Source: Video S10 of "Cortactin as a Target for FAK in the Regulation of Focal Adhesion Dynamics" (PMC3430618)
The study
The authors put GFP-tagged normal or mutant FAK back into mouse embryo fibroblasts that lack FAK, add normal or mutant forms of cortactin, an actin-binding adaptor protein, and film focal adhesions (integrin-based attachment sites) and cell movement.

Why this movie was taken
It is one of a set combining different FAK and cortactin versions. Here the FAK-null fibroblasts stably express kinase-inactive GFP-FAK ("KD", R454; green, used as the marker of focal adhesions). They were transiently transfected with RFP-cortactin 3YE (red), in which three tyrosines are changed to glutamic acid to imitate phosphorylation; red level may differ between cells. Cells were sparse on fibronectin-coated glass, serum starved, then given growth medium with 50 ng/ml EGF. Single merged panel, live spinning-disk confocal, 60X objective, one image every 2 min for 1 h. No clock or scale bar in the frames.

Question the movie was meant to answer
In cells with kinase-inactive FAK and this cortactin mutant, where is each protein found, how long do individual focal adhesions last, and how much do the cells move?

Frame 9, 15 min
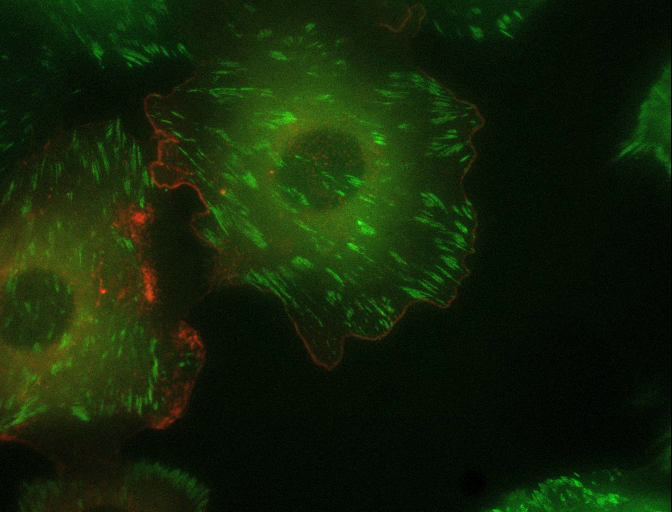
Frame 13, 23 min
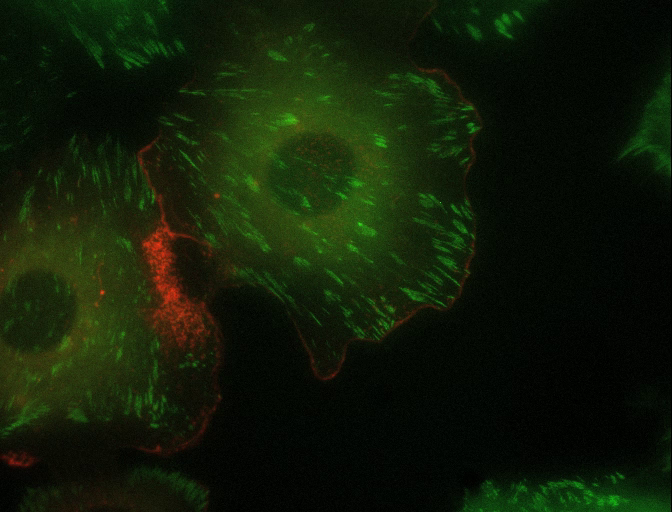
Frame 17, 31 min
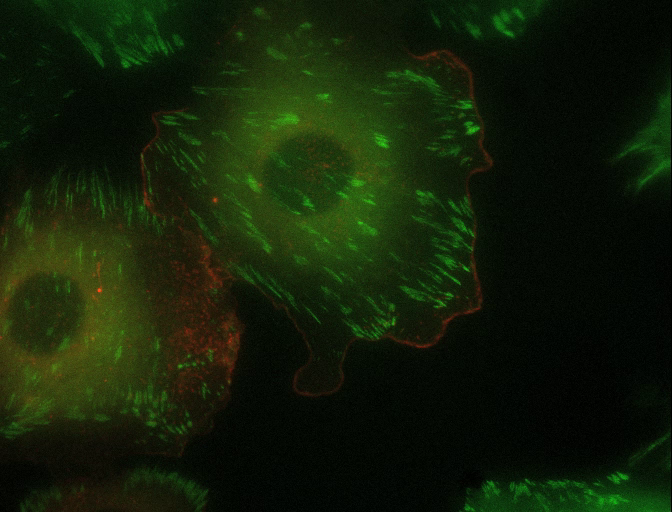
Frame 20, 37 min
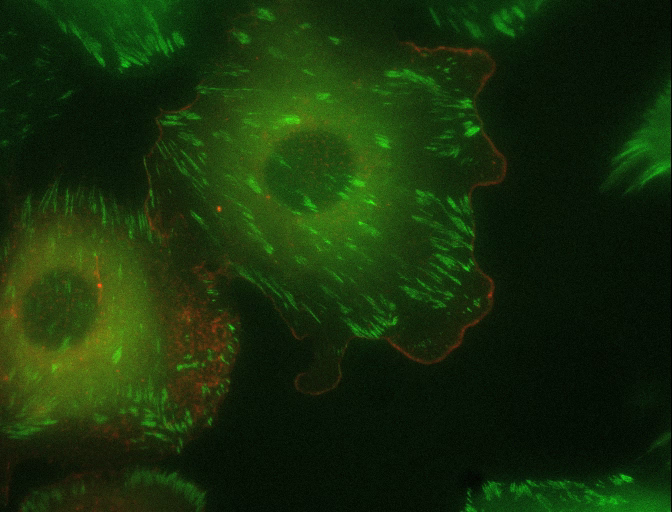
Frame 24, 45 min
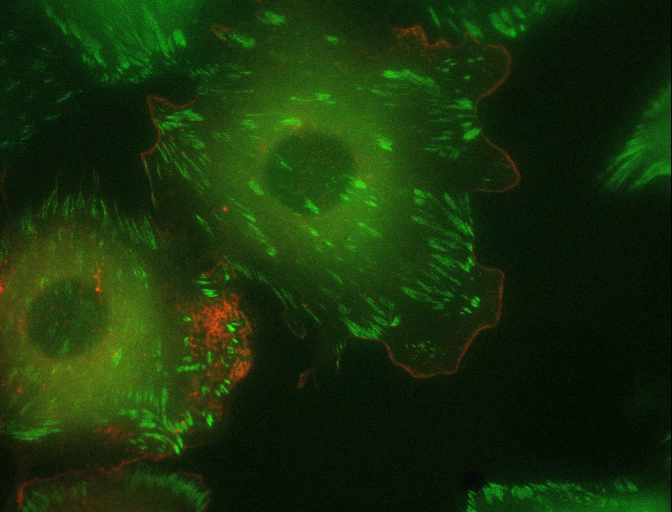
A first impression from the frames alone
Two successive cortactin 3YE meshworks travel outward at the same front, the first on adhesion-poor membrane and the second over an adhesion-bearing front. Seen: patches appear at 14-15 min, fuse by 19-23 min into a labyrinth-textured band almost free of FAK plaques, widen toward the edge and scatter by 31 min. After about 10 quiet minutes a second meshwork condenses at 41-45 min among the new adhesions, moves outward and splits around 54-56 min. The restart at one place, with onsets roughly 27 min apart, fits an excitable Arp2/3 network. Rings at 43 and 48 min and sharp curved lines inside the front at 46-54 min look like folds or cups and favour ruffling or macropinocytosis; the fine mesh over the basal adhesions favours a ventral wave. The second may be a different structure from the first. A phosphomimetic that still assembles and disperses in bursts is clearly not locked in place. Two events do not establish a period.

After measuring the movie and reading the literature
Cortactin surges twice at one advancing cell front
In one fibroblast, an actin-binding protein surged into a grainy patch near the advancing edge, faded for about ten minutes, then surged again nearby, which looks most like ordinary bursts of edge ruffling, though the cause was not tested.

The evidence is two events at one front of one cell. The tests that would identify the structure (actin or membrane probe, z-stack, TIRF, inhibitors) cannot be run on this file.

The left cell does show two episodes of grainy cortactin 3YE. The first condenses at 12-15 minutes, peaks near 25 and is nearly gone at the same threshold by 33-35. The second reappears by 39-41 and peaks near 48. Focus, bleaching and saturation do not explain them. Cortactin relative to GFP-FAK is roughly 2.5 to 5 times that of the cell body, so thickness alone is unlikely.

The first reading needs three changes. The interval is dim rather than empty, with grains persisting. The second mesh does not travel as a whole: the inner part is nearly stationary and the outer part follows the edge. It never disperses before filming stops. The second mesh does lie in an adhesion-bearing front, but its pixels are poor in plaques like the first mesh's; compression darkens red at plaques, so this avoidance is uncertain.

Edge motion gives mixed support for a ruffling burst. One stretch of edge slowed from 2.7 to 0.6 px/min in the dim interval and then sped to 3.9; another slowed only from 3.2 to 1.65. Against simple coupling, the edge was already moving at 4.2 px/min before the first mesh.

Three of four usable margins on two cells in this movie flared twice, out of phase. Recurrence is therefore not special to this front. In the five other movies no clean second flare was found; one margin in S6 rose weakly again, and several boxes are poor negatives. Transient or grainy patches were seen by eye in three of five, with wild-type, 3YE and 3YF cortactin, so nothing specific to this mutant is shown.

Bursts of lamellipodial ruffling, with folds in the second episode, fit best (inferred, about 60%). A ventral actin wave remains possible because part of the first mesh lies well behind the edge; published adhesive waves are shorter lived and independent of the edge. Published dorsal ruffle waves are more than ten times faster, if the inferred pixel size is right. Excitability is neither supported nor excluded.

The paper notes 3YE in protrusions, and Figure 8B plots a comparable single patch with wild-type proteins without discussing it. Recurrence is not described in the passages read, but recurrent fibroblast ruffles are known. What remains new is small: this mutant can clear and gather again in one cell, and with endogenous cortactin present it may only report actin turnover.

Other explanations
1. Ventral actin wave (adhesive F-actin wave kind): about 25%. For: fine grain in the plane of adhesions, mesh 1 partly far behind the edge, about 0.5 um/min (inferred pixel size) against 1.61 +/- 1.06 um/min in PMC3206032. Against: about 15 min or longer versus 7 min average lifespan there; those waves arise at random sites and are infrequent in MEFs. Decisive test (TIRF or z) cannot be run.
2. Circular dorsal ruffle or macropinocytic cups as the main structure: about 10% for both meshes, higher for mesh 2's rings. For: rings, lines. Against: published 0.12 um/s, about 7 um/min, is far faster than measured here.
3. Focus, gain or codec artefact: under 5% for the surges. Central-cell controls are steady. Texture and plaque exclusion are more vulnerable: red-green texture correlation is 0.5-0.7 within the mesh.
4. Neighbour contact triggers mesh 1: untested. Patches appear at 14-15 min, before the neighbour's ruffle visibly reaches them at 21-25 min, but a thin bridge already linked the cells.
5. Intrinsically excitable Arp2/3 network: untested and not excluded; it could underlie either 1 or the best explanation. Two events, a residual mesh, no perturbation.

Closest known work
Nearest opened: PMC3206032 (passages): ventral F-actin waves coupled to integrins in U2OS, B16 and infrequently MEFs; similar propagation on an adhesive surface, but independent of the edge, 7 min average lifespan, no cortactin 3YE or kinase-inactive FAK in the passages read.
PMC4289068 (passages): dorsal ruffles reappearing at one place in fibroblasts, typical period 6 min on shaped cells, 0.12 um/s; same recurrence, faster and dorsal.
PMC3430618 (source, passages and Figs 8, 9): same cells and probe, single patches; no recurrence described.
PMC5902610 (abstract opening only): growth-factor-induced recurrent polarised dorsal ruffle waves described as excitable; closest concept.
PMC5481797, PMC3245448, PMC2973953 (abstract openings only): bistable dorsal fronts; cortactin phosphorylation in motility and lamellipodia.
Left as new: only that two surges of this mutant occurred at one front of one cell with kinase-inactive FAK.

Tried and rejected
Automated polar map of margin flares: masks broke or merged (whole-cell columns in S9, S12; lost cell in S7); its counts are not used. Box measure finds the visible main-movie case, but S12 and S6-left boxes drift with brightness or cell shape and S7 top is swamped by cytoplasm, so they are weak negatives. The neighbour's lower-edge box in a check is contaminated late by the left cell and not counted. Edge y310-350 is invalid after about 43 min (merges with neighbour). Whole-front area at a low threshold mixes in cytoplasm and hides the gap; not used. Mesh-linked green rise (16 to 36, then 27) as FAK recruitment: dropped, because green also follows red by 0.11-0.20 in the neighbour's rim and 0.06-0.10 in an RFP-only cell; thickness or crosstalk suffices. Focus and bleaching rejected as causes.

